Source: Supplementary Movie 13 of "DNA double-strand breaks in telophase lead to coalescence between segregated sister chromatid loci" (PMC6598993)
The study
The authors arrest budding yeast (Saccharomyces cerevisiae) in telophase with the temperature-sensitive cdc15-2 allele (37 °C), make DNA double-strand breaks, mostly with the drug phleomycin (10 µg/mL), and study how the arrested cells respond, including their chromosomes and spindle.

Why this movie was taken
It is one of four movies (11-14) of microtubules in single cells after 1 h in phleomycin. Green is taken to be GFP-Tub1 (tubulin, marking microtubules). The paper also describes strains with the spindle pole bodies labelled with Spc42-mCherry, but no red channel is evident here. The pale outlines of the cells are probably from bright field. There is one panel, showing a mother-daughter pair joined at the bud neck, with parts of neighbouring cells. Wide-field fluorescence, single focal plane; stated as 2 min at 2 s per frame, although the file holds more frames than that implies. No clock or scale bar is visible.

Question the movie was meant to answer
How are the microtubules arranged in a phleomycin-treated, telophase-arrested cell, and do their arrangement and position change over about two minutes?

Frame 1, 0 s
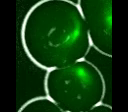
This mother-daughter pair is held in telophase: inactive Cdc15 kinase blocks the mitotic exit network, so mitotic cyclin-dependent kinase activity stays high enough to prevent spindle disassembly and cytokinesis. In an ordinary cdc15-2 block, a long, thin bundle of nuclear microtubules runs through the bud neck and holds the two spindle pole bodies, and the separated chromosome sets, far apart. From each pole body, astral microtubules extend into the cytoplasm, where dynein and cortical contacts can pull on them. Phleomycin has been breaking the DNA for an hour, and the movie asks whether this apparatus stays extended and still.

Here each cell body contains a concentrated GFP-Tub1 mass. The larger cell, probably the mother, has a bright focus on a curved band well away from the neck; the smaller cell has a compact focus just inside the neck, with a fainter tail leading into its interior. Each focus probably marks a pole body with its microtubules, but none is labelled here. No continuous bundle is visible through the neck, so the classic elongated spindle is not evident. It may have broken down, or a thin, dim midzone may lie outside this single focal plane. The pale inner arc in the larger cell is probably the vacuole edge, not microtubules.

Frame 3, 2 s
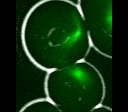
Both microtubule arrays are already moving, so the microtubules are not held rigid by the arrest. In the larger cell, the GFP-Tub1 focus shifts a little toward the side facing the neighbouring cell, and the smooth curved band becomes more angular: one arm runs up near the cortex and a straighter arm runs inward, meeting at the focus. In the smaller cell, the focus slides sideways along the inside of the neck, toward its middle, by roughly a twentieth of the larger cell's width. The foci move relative to the cell outlines, so stage drift does not fully explain this.

If each focus is a pole body, a bend at that point would fit astral microtubules being pulled or pushed at the cortex, with dynein a likely motor. Tilting of the bundle through the single focal plane could look similar, and one 2 s step cannot show sustained travel. Still no bundle is visible across the neck.

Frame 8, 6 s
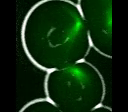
The microtubule array in the larger cell keeps travelling, which makes sustained movement more likely than a one-step flicker. Its GFP-Tub1 focus slides along the cortex away from the neck by about a seventh of the cell's width, in two successive steps the same way. The gap between the two foci therefore widens by about a fifth in 4 s, so the probable poles move apart rather than together. The cell outlines stay put, so drift is excluded.

The focus follows the arm ahead of it, which now curves along the cortex, while the trailing arm swings and lengthens toward the neck. If the focus is a pole body, this fits cortical dynein pulling on leading astral microtubules, although pushing from behind would look similar. Part of the shift may be the brightest stretch of a blurred band changing place.

In the smaller cell, the focus moves slightly closer to the neck and its signal now stretches to the neck itself. With a faint streak pointing neckward in the larger cell, a thin spindle linking the two arrays is more plausible than I suggested, but no continuous bundle is resolved. Two half-spindles that have lost contact, each free to move, would look the same.

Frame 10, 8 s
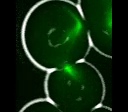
The smaller cell's microtubule array now shifts into the bud neck. Its GFP-Tub1 focus moves by about an eighth of the larger cell's width and becomes compact in the neck opening, with a short tail trailing into the smaller cell. If the two foci mark pole bodies, the poles have come closer by roughly a sixteenth. That only partly undoes the widening seen up to 6 s, so it is not regression of a spindle.

Assuming a mother about 5 µm wide and 2 s per step, the speed is about 0.3 µm per second, faster than yeast dynein usually moves microtubules (about 0.12 µm per second in a gliding assay; PMC4339881). A bent array springing back, or the brightest stretch of a tilted bundle changing focus, may therefore contribute.

In the larger cell, the focus stops advancing and slips slightly back, so the sustained travel I inferred was brief. Its cortical arm sharpens, through microtubule growth or by entering focus. A faint haze still points neckward, but no continuous spindle is resolved.

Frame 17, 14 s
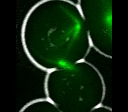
The smaller cell's microtubule array crosses the bud neck, so that both probable poles briefly lie in the larger cell. Its GFP-Tub1 focus stays at the neck until about 10 s, then moves in steps to a point just on the larger cell's side, about a twentieth of that cell's width past the neck, leaving only a short tail across the neck. The gap between the foci shrinks by about another tenth. This brings it back to its value at 0 s, so the approach cancels the earlier widening and does not by itself show regression.

As it crosses, the array turns toward a faint fibre extending ahead along the larger cell's cortex. If this is an astral microtubule, cortical dynein could be pulling the array through; pushing from the smaller cell remains possible. With the same assumed cell size, travel averages about 0.1 µm per second, now compatible with dynein.

In the larger cell, the other focus barely moves but resolves into several arms, one thin and pointing toward the neck. That could be an interpolar bundle no longer joined to the other pole, or an astral microtubule; no continuous link is resolved. A pole able to leave its own cell is what a weakened or detached spindle would allow. Whether the smaller cell's chromosomes follow cannot be seen.

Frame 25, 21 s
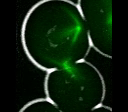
The smaller cell's microtubule array reverses, so its entry into the larger cell was not a one-way crossing. It stays put until about 16 s, then its brightest part slips back toward the neck by roughly a twelfth of the larger cell's width. The array loses its compact focus and spreads across the neck, with a longer tail in the smaller cell and a fibre still reaching along the larger cell's cortex. This suggests opposing forces on microtubules in both cells, probably cortical dynein on each side, though elastic recoil is possible. The tail appears faster than yeast microtubules usually grow, so sliding or tilting into focus probably contributes.

The larger cell's focus shifts only slightly, and the gap between the foci hardly changes: the approach has paused. Its arms resolve into a clear three-way fan as the thin neckward fibre fades. That fibre therefore looks less like a stable spindle link than a dynamic microtubule or one leaving focus.

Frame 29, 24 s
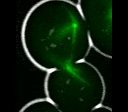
The smaller cell's pole returns to its own side of the neck, ending its visit to the larger cell after roughly 10 s. Its focus crosses back at about 21-22 s and then sits just inside the smaller cell, while a thin, nearly straight fibre becomes visible between the two arrays. In the larger cell, the lower arm of the fan swings into line with the neck. A faint GFP-Tub1 strand extends it almost to the array there, as the focus shifts inward and away from the neck by about a fourteenth of the cell's width. The gap between the foci widens by roughly a tenth. A spindle link is therefore plausible again. It may be a thin residual bundle, or interpolar microtubules from the two poles coming back into line, although a long astral microtubule could look the same.

In the smaller cell, the tail becomes longer and straighter, while the opposing fibre along the larger cell's cortex fades. The balance has probably shifted toward pulling by cortical dynein in the smaller cell. Tilting into focus could also contribute, since the tail lengthens faster than astral microtubules usually grow (about 1.4 µm per minute in other yeast work; PMC6080947).

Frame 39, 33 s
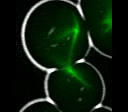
The two microtubule arrays become joined by a continuous, straight fibre. At 24 s the middle of the path was barely above background. By about 28 s signal reaches in from both ends, from the larger cell's lower arm and from the neck, and by 31-33 s the space between is filled. The strand's weakest point more than doubles in brightness while the rest of the cell bleaches, so display or bleaching cannot explain it. This fits interpolar microtubules that had come apart re-engaging in an overlap; a thin residual bundle tilting into focus is the main alternative.

From about 30 to 31 s, both foci step toward the smaller cell: the larger cell's by roughly a fifteenth of its width, the neck focus by less. Their moving together as the fibre fills in suggests that it can carry force. The gap shrinks by about a sixteenth, so the separation at 24 s did not continue.

In the smaller cell, the straight tail brightens while the opposing haze along the larger cell's cortex fades. The pole shifts slightly the way the tail points. If the tail is astral, cortical dynein there is probably pulling the linked poles, with the larger cell's upper arm swinging to trail behind its focus. Pushing from the larger cell remains possible.

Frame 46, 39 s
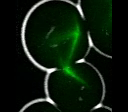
The linked microtubule arrays keep drawing together, mainly because the larger cell's pole moves toward the neck. If the foci mark poles, its focus travels neckward in small steps by about a twentieth of the cell's width, while the focus at the neck only slides slightly sideways. The gap shrinks by roughly another sixteenth.

The fibre between them swings with these shifts and stays straight as it brightens, strengthening the case for a residual spindle. A straight, brighter link could mean that its microtubules shorten or slide into greater overlap, but tilting or better focus would look similar.

At the neck, a short, faint fibre becomes distinct by 39 s, splaying from the focus into the larger cell at an angle to the link. It is probably an astral microtubule re-exploring that side, which could restore cortical pulling against the smaller cell's tail. That tail stays straight and barely shortens, so the opposing forces have not visibly reversed the motion yet.

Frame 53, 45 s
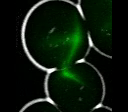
The linked microtubule arrays now move toward the smaller cell almost as one unit, so force seems to pass between them through the fibre. From about 41 s, the larger cell's focus travels neckward in steps totalling roughly a thirteenth of the cell's width. Meanwhile the focus at the neck moves a little over half that distance, further into the smaller cell and sideways along the neck. The gap narrows only by about a twentieth, so this is mainly shared movement rather than spindle shortening.

The smaller cell's tail loses up to a fifth of its visible length, but mostly by 41 s, before the poles step. It then keeps its length while its pole moves across the direction it points. Dynein reeling in this tail therefore fits neither the timing nor the direction. Pulling on a microtubule outside the focal plane, or pushing from the larger cell's upper arm, which trails along the cortex, remains possible. The whole array blurs by 45 s, probably leaving focus, so part of the apparent shortening may be tilt.

The short fibre splaying from the neck fades by 43 s, so the renewed pulling I suggested at 39 s did not take hold.

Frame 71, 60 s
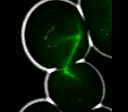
The linked poles first continue toward the smaller cell, then snap back as a unit, so the shift seen at 45 s is released. From about 47 to 52 s the larger cell's focus moves neckward by roughly an eleventh of the cell's width, while the smaller cell's pole slides as far, mostly sideways along the inside of the neck. From 53 to 55 s both return, and then nearly stall. The connecting fibre stays straight and sharpens, as expected of a bundle that holds the poles together.

The gap is shortest at 52 s, about a quarter less than at 27 s, and then reopens by nearly a tenth. The joined spindle has therefore shortened in projection, through deeper sliding overlap, loss of microtubule length, or tilt. A continuous link now does not tell us whether it survived throughout or had come apart and rejoined.

The smaller cell's tail lengthens slightly up to 52 s with its tip almost fixed while its pole moves away, then shortens by about a third as the pole returns. Its visible tip lies near the middle of the cell, so cortical contact is not shown; swinging through the focal plane could change its length. Meanwhile, the larger cell's inward arm sharpens from haze into a thin, slightly curved fibre; it may help pull the spindle back, or merely have entered focus.

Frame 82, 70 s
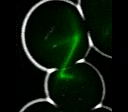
The spindle link lengthens, then both poles shift toward the smaller cell again, so the stall at 60 s was brief. Between about 62 and 68 s the larger cell's focus edges away from the neck while the smaller cell's pole slides slightly sideways. The gap between the foci widens by nearly a tenth, and the fibre stays straight and continuous. By 70 s both poles step toward the smaller cell together, keeping that wider gap. The spindle thus continues to recover length after its shortest point at 52 s: its microtubules may be sliding apart or growing, or it may have tilted closer to the focal plane.

The smaller cell's tail swings by about 25°, closer to the plane of the neck, and its pole moves away from the direction the tail points. Pulling along that tail cannot explain this. Pushing by the tail is not supported either, because its visible tip ends near the middle of the cell, well short of the side cortex. An unseen microtubule may be pulling, or force may come from the larger cell through the link. The larger cell's inward arm broadens and swings slightly toward the neck but persists, so it has probably tilted rather than disassembled.

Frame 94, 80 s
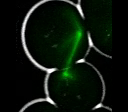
The linked poles repeat their earlier excursion and return, so the spindle seems to shuttle through the neck as one unit. Between about 72 and 74 s both foci stand displaced toward the smaller cell by roughly a fifteenth of the larger cell's width. They then return by about twice that, mostly from 75 to 79 s, before pausing. The fibre stays straight. The gap rises by about a twentieth during the return and keeps that gain, so the slow lengthening since 52 s continues modestly, although tilt could contribute.

In the smaller cell, the tail is longest from 70 to 73 s as its pole moves away from where it points, then shrinks to a blurred stub, starting just before the main return. A growing astral microtubule pushing on the cortex would fit the direction but not the rest: its visible tip stays near the middle of the cell. The pole's first step is also about 0.1 µm per second if the mother is 5 µm wide, several times faster than astral microtubules usually grow (about 1.4 µm per minute; PMC6080947). Motor-driven sliding or recoil is more plausible. In the larger cell, the upper arm bends as its pole nears the cortex; dynein pulling there probably helps the return, but elastic recoil is possible.

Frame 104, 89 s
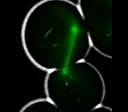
The residual spindle pivots at the neck as the larger cell's pole comes off the cortex, so the return toward that cell resumes after its pause. At 83 s both poles step slightly deeper into the larger cell. Then from 85 to 89 s the larger cell's focus swings inward and away from the neck, ending about a tenth of the cell's width from where it began, while the smaller cell's focus barely moves until a last small step to the neck. The link tilts by about 5° but stays straight, and the gap changes by only a few per cent, as expected of a stiff bundle.

The larger cell's pole moves roughly where its upper arm points, which favours cortical dynein pulling along that astral microtubule; pushing off the nearby cortex is an alternative. The arm and focus blur from 86 s, probably by leaving focus, so part of the swing may be out of plane. In the smaller cell, the stub fades further, leaving little visible counter-pull.

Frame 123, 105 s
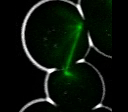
The residual spindle lengthens as its poles move apart, while astral microtubules reappear at both ends. By 94 s the larger cell's pole has swung back toward the cortex facing the neighbouring cell, and it later edges farther from the neck, shifting about a twelfth of the cell's width in all. At about 97 s the smaller cell's pole steps slightly inward. The gap widens gradually by about a tenth, mostly before 101 s, and the link stays straight. Sliding or growth of spindle microtubules could do this, but the link also sharpens, so some of the gain may be tilt back into the focal plane.

The smaller cell's tail strengthens from about 95 s along the direction its pole then moves, so cortical pulling may have resumed there, although the visible tip still ends near the middle of the cell. By 105 s it is a shorter, weaker stub, so any such pull was brief. In the larger cell, the upper arm sharpens, then dims, and short inward fibres fan from the pole. That pole moves sideways to its upper arm, so the dynein pull along it that I favoured at 89 s cannot explain this swing.

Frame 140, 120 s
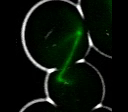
After a pause until about 112 s, the residual spindle makes another excursion toward the smaller cell, again as one unit. By 120 s the larger cell's pole has slid along the cortex toward the neck by about an eleventh of the cell's width. The smaller cell's pole has moved deeper and sideways by about a seventh, in similar steps through to the end. The link pivots by about 7° in the neck and bows slightly, so it transmits force but is not rigid. The gap widens by only about 5%, which tilt could explain.

The smaller cell's tail lengthens modestly into a thin fibre by 117 s as its pole moves sideways away from where the tail points, then blurs. The cortical pulling along this tail that I suggested at 105 s cannot drive this excursion. Pushing is not supported either: the visible tip ends near the middle of the cell and drifts with the pole instead of staying fixed against the cortex, and the pole moves farther than the tail lengthens. Cortical dynein on a microtubule outside the focal plane, or force transmitted from the larger cell, is more plausible. In the larger cell, the upper arm fades and one inward fibre of the earlier fan remains and swings away from the link, so its astral microtubules keep remodelling.

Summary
This telophase-arrested mother-daughter pair keeps a mobile microtubule apparatus. With Cdc15 inactive, spindle disassembly and cytokinesis should be blocked, while astral microtubules can still link the poles to the cortex. The poles are inferred from GFP-Tub1 foci. Early on, two bright arrays with no resolved link move independently: the gap widens by a fifth by 6 s, then closes again as the smaller cell's pole crosses just into the larger cell (12-20 s). It is back on its own side by 22-24 s. A faint strand then appears, and from 28 to 33 s signal reaches in from both ends and fills the gap, brightening while the rest of the cell bleaches. Detached interpolar microtubules have probably rejoined, although a thin bundle tilting into focus could look similar. The linked poles then shuttle toward the smaller cell and back (41-55 s, 69-79 s) and move that way again by 120 s. The gap shrinks by about a quarter from 27 to 52 s, then widens by nearly half by 120 s, although tilt may contribute. Astral fibres lengthen, swing and vanish; cortical dynein and recoil are probable drivers, but none is reported directly.

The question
Mostly answered for this cell. The arrangement changes from two separate arrays (0-14 s) to one straight bundle through the neck between two probable poles (33 s onward), with astral fibres splaying from both ends. Position changes too: compare 0, 14, 52, 70 and 120 s. The link is short for telophase; the projected gap stays between about half and three-quarters of the larger cell's width. This could reflect regression before filming, but the shortening seen here is reversed. Without an untreated control, pole or chromosome markers, or depth, the movie cannot attribute this behaviour to DNA damage. Timing is sound: each image is repeated two or three times in the file, giving about 59 distinct images 2 s apart. Absolute speeds remain uncertain because there is no scale bar.

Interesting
First, the link fills in from both ends at 28-33 s, just after the smaller cell's pole returns. Separated half-spindles may recapture each other and restore coupled movement. Confidence is moderate, because a faint bundle out of focus cannot be excluded. Fast z-stacks with the midzone crosslinker Ase1 labelled would test this.

Second, from about 12 to 20 s both probable poles lie in the larger cell. Brief crossing could bring the separated chromosome sets closer. The focus crossing is clear, but its identity and any chromosome movement are not. Spc42-mCherry with a labelled histone would test this, alongside an untreated block.

Third, at 47-52, 70-73 and 112-120 s the smaller cell's pole moves away from where its tail points. Pulling along that tail is ruled out, and pushing is unlikely because the visible tip ends near mid-cell and the early steps outpace usual astral growth. The driver may be dynein on an unseen microtubule or force from the larger cell. Confidence is low to moderate. Fast z-stacks with a plus-end marker such as Bik1, in cells with and without dynein (*dyn1Δ*), would test this.

